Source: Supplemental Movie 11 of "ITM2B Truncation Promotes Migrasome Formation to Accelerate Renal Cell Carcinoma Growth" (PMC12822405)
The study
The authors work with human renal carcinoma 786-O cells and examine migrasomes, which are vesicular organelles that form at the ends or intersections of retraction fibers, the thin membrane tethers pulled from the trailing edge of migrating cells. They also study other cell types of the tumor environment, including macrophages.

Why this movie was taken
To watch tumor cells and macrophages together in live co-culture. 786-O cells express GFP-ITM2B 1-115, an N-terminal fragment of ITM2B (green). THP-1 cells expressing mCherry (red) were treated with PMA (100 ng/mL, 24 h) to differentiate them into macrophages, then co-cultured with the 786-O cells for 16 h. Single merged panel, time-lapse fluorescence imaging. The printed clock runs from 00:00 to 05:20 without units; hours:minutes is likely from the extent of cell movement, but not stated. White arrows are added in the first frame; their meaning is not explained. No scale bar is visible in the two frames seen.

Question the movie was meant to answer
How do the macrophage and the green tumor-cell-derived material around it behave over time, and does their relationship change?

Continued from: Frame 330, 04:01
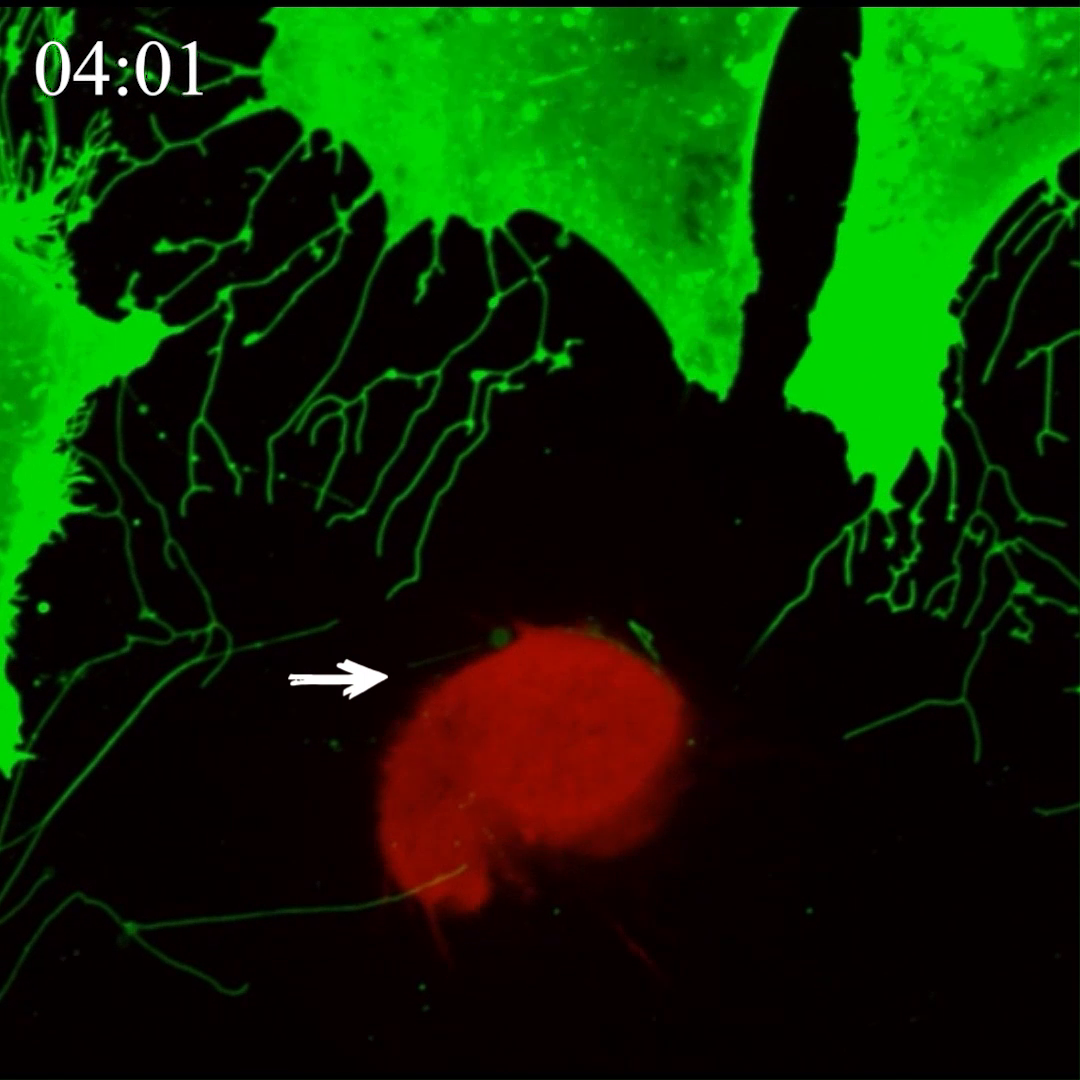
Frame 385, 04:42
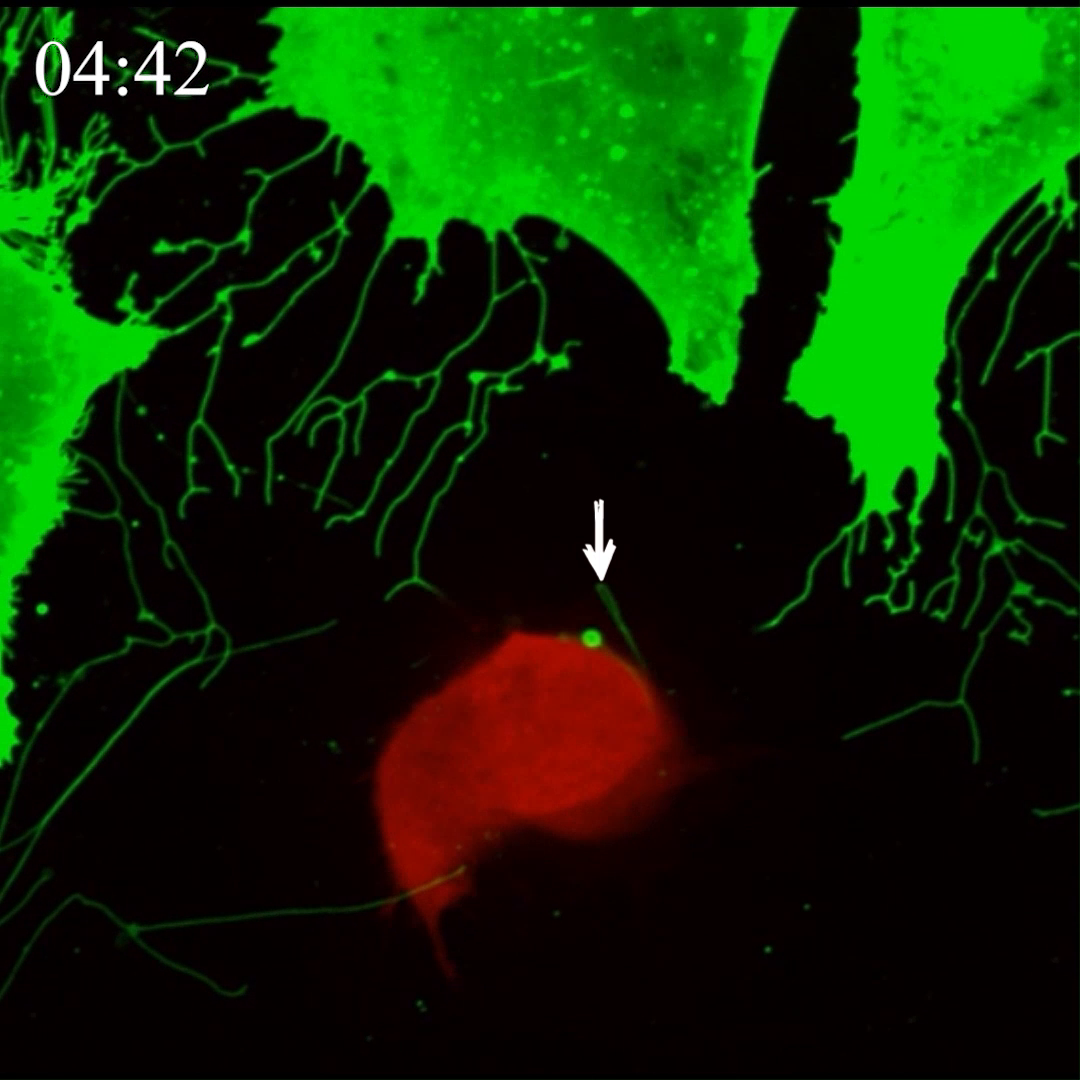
The macrophage stops swinging toward the fiber bundle and settles into a comma shape, while the short piece of fiber on its margin changes from a hook to a straighter, partly doubled rod. The lobe over the isolated fiber narrows into a tail with a trailing strand, but that fiber's inner end still does not move. A small ruffle on the opposite flank appears around 04:13–04:24 and withdraws. The near swelling fades, and the strand leading outward from it shortens from the macrophage's side, leaving a short detached dash at 04:42. The part close to the cell has been lost, cut or lifted out of focus.

The hook straightens by 04:08 and then projects farther from the margin. It may be unfolding as attachments release, or being uncovered as the margin edges back. Either fits continued external attachment better than uptake. A vesicle on the same margin appears by 04:06 and brightens into a clear ring by 04:42. It coexisted with the fading near swelling, so it is probably a separate migrasome-like body, perhaps from the bundle. It remains at the edge, so binding is supported but engulfment is not.

The tumor cell's tail repeatedly sends out filopodium-like processes, from about 04:08 to 04:39; each sweeps and retracts within minutes without reaching the macrophage.

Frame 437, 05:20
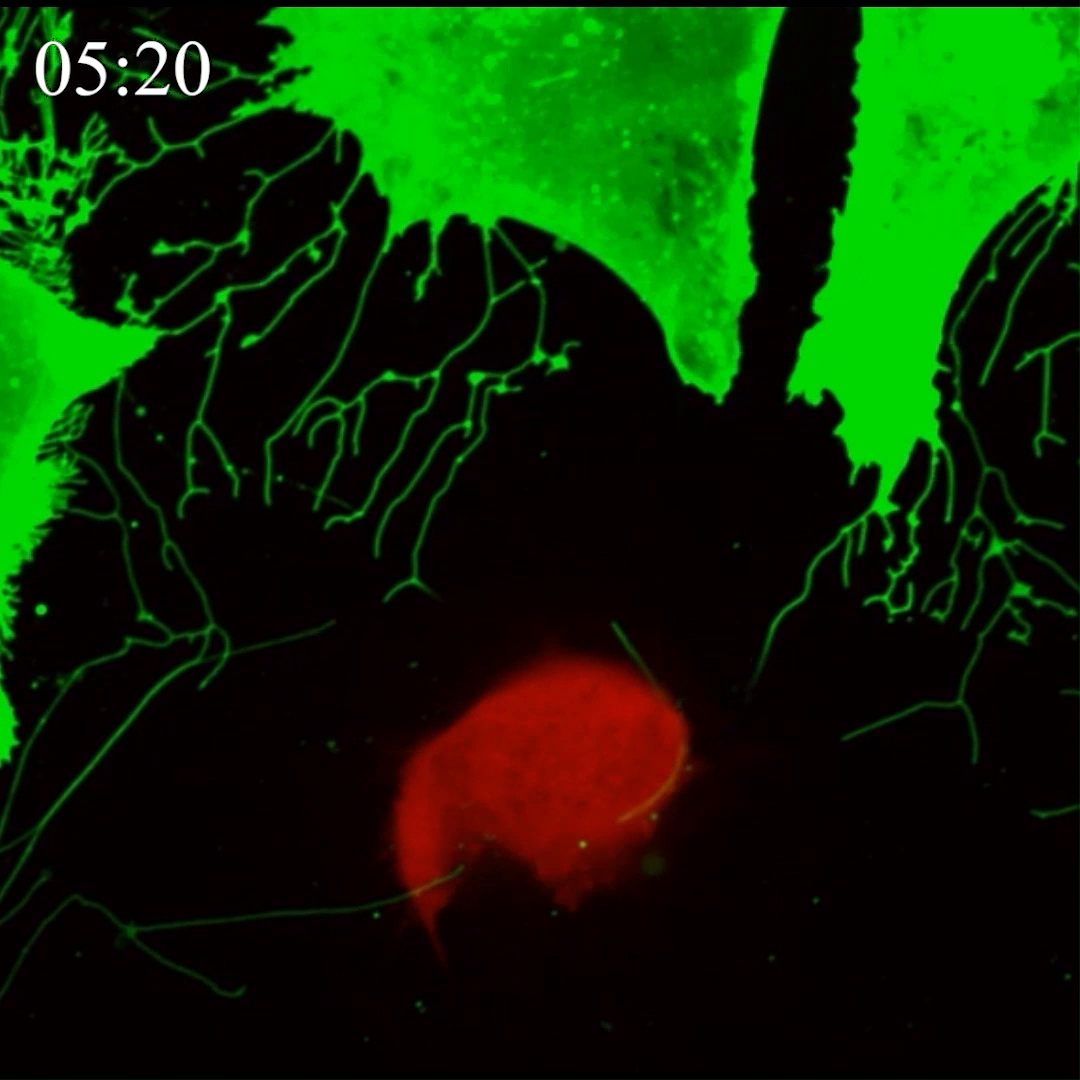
The macrophage draws its captured fiber around its own margin, the closest it comes to uptake in this movie. The bright ring-like vesicle slides along the edge to the fiber's base by 04:48, dims to a small swelling by 05:01, and is no longer distinct by 05:10. Cortical or actin-driven surface flow could carry it there, but fusion, engulfment or focus change could each explain its loss. The faint line trailing from it along the margin lengthens and then brightens into a long arc that ends over the cell body, with its outer end still projecting. The "short piece" noted earlier was therefore probably the exposed end of a longer fiber, now wrapped around the macrophage or partly internalised.

From 05:14 a dim, round GFP vesicle comes into view just beyond the end of the arc, with bright specks in the spreading edge beside it. It may be cargo carried around the cell or a vesicle drifting into focus.

A brief mCherry ruffle reaches toward the tip of another tumor-cell fiber at 05:07. As it withdraws, that fiber extends toward the macrophage by 05:13, suggesting it was grabbed and pulled. The isolated fiber stays anchored. The movie thus supports capture and pulling, while complete engulfment remains unproven.

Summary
Migrating 786-O cells leave GFP-ITM2B 1-115-labelled retraction fibers with migrasome-like swellings, and the mCherry macrophage handles this material mechanically. At 00:00 it already carries bent fibers, a tether to a tumor cell's tail and an edge-bound vesicle. It spreads toward the tail (00:41), and the vesicle vanishes as ruffles sweep over it (00:44). The macrophage then contracts by 01:07–01:20, pulling attached fibers inward. The tether loses its visible middle at 01:04, but its stub on the tail persists for hours and swings to point at the departing macrophage, so the link probably survived out of focus. GFP signal over the cell falls about tenfold by 02:05. A straight strand recoils by 02:07. The macrophage migrates away (02:14–02:41), covering an isolated fiber without moving it and reaching over a large vesicle (02:22–02:24). A loaded fiber snaps at 02:50. The cell becomes compact by 03:24 and swings back by 04:01. By 05:20 one fiber hugs its margin in a long arc, while the near swelling is no longer visible. Changing adhesion and actomyosin contraction probably drive these cycles of capture, pulling and release. Meanwhile, a neighbouring tumor cell advances along its own fibers, reaching a star-shaped junction by 04:01.

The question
The movie answers partly. The relationship clearly changes: the macrophage starts with several attached fibers (00:00), drags them while contracting (01:20), loses most of the visible load (02:05) and ends with one around its margin (05:20). Contact and pulling are well supported. Uptake is not. Three arrowed structures are lost in turn: the edge vesicle (arrow removed at 00:41, vesicle lost at 00:44), the near swelling (arrow removed at 04:12 as it fades) and a second edge vesicle (arrowed 04:06–04:58, indistinct by 05:10). The authors may read these losses as uptake. In other work, macrophages absorb tumor-cell migrasomes (PMC12365025). However, no matching GFP-filled compartment appears inside, although GFP is quenched in acidic lysosomes (PMC6961211), so its absence does not exclude uptake. The first vesicle flickered before it was lost, and the isolated swelling faded without any macrophage near it, so fading alone proves nothing. Optical sections, an acid-stable tag and a lysosome marker would be needed.

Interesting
1. A neighbouring tumor cell re-covers its own retraction fibers (00:41–04:01). The fibers may preserve adhesive tracks and return membrane to the cell. The advance is clear; guidance is likely, membrane recovery a guess. Test by cutting fibers with a laser, imaging integrins, and pulse-labelling fiber membrane to see if it re-enters the cell.

2. The macrophage drags some fibers but crosses the isolated one without displacing its inner end (02:41–05:20). Substrate anchorage may decide what a macrophage can harvest. The difference is clear; the cause is uncertain, because the macrophage may never have gripped that fiber. Test with integrin imaging, traction measurements and substrates of different adhesiveness.

3. Another tumor cell beside the branched network appears to withdraw from a fan of processes, leaving a fine lattice by 05:20. Retraction may create junctions directly, offering sites for migrasomes. Confidence is moderate, since the lattice may partly predate withdrawal. Test with faster volumetric imaging and a tetraspanin-4 migrasome marker.

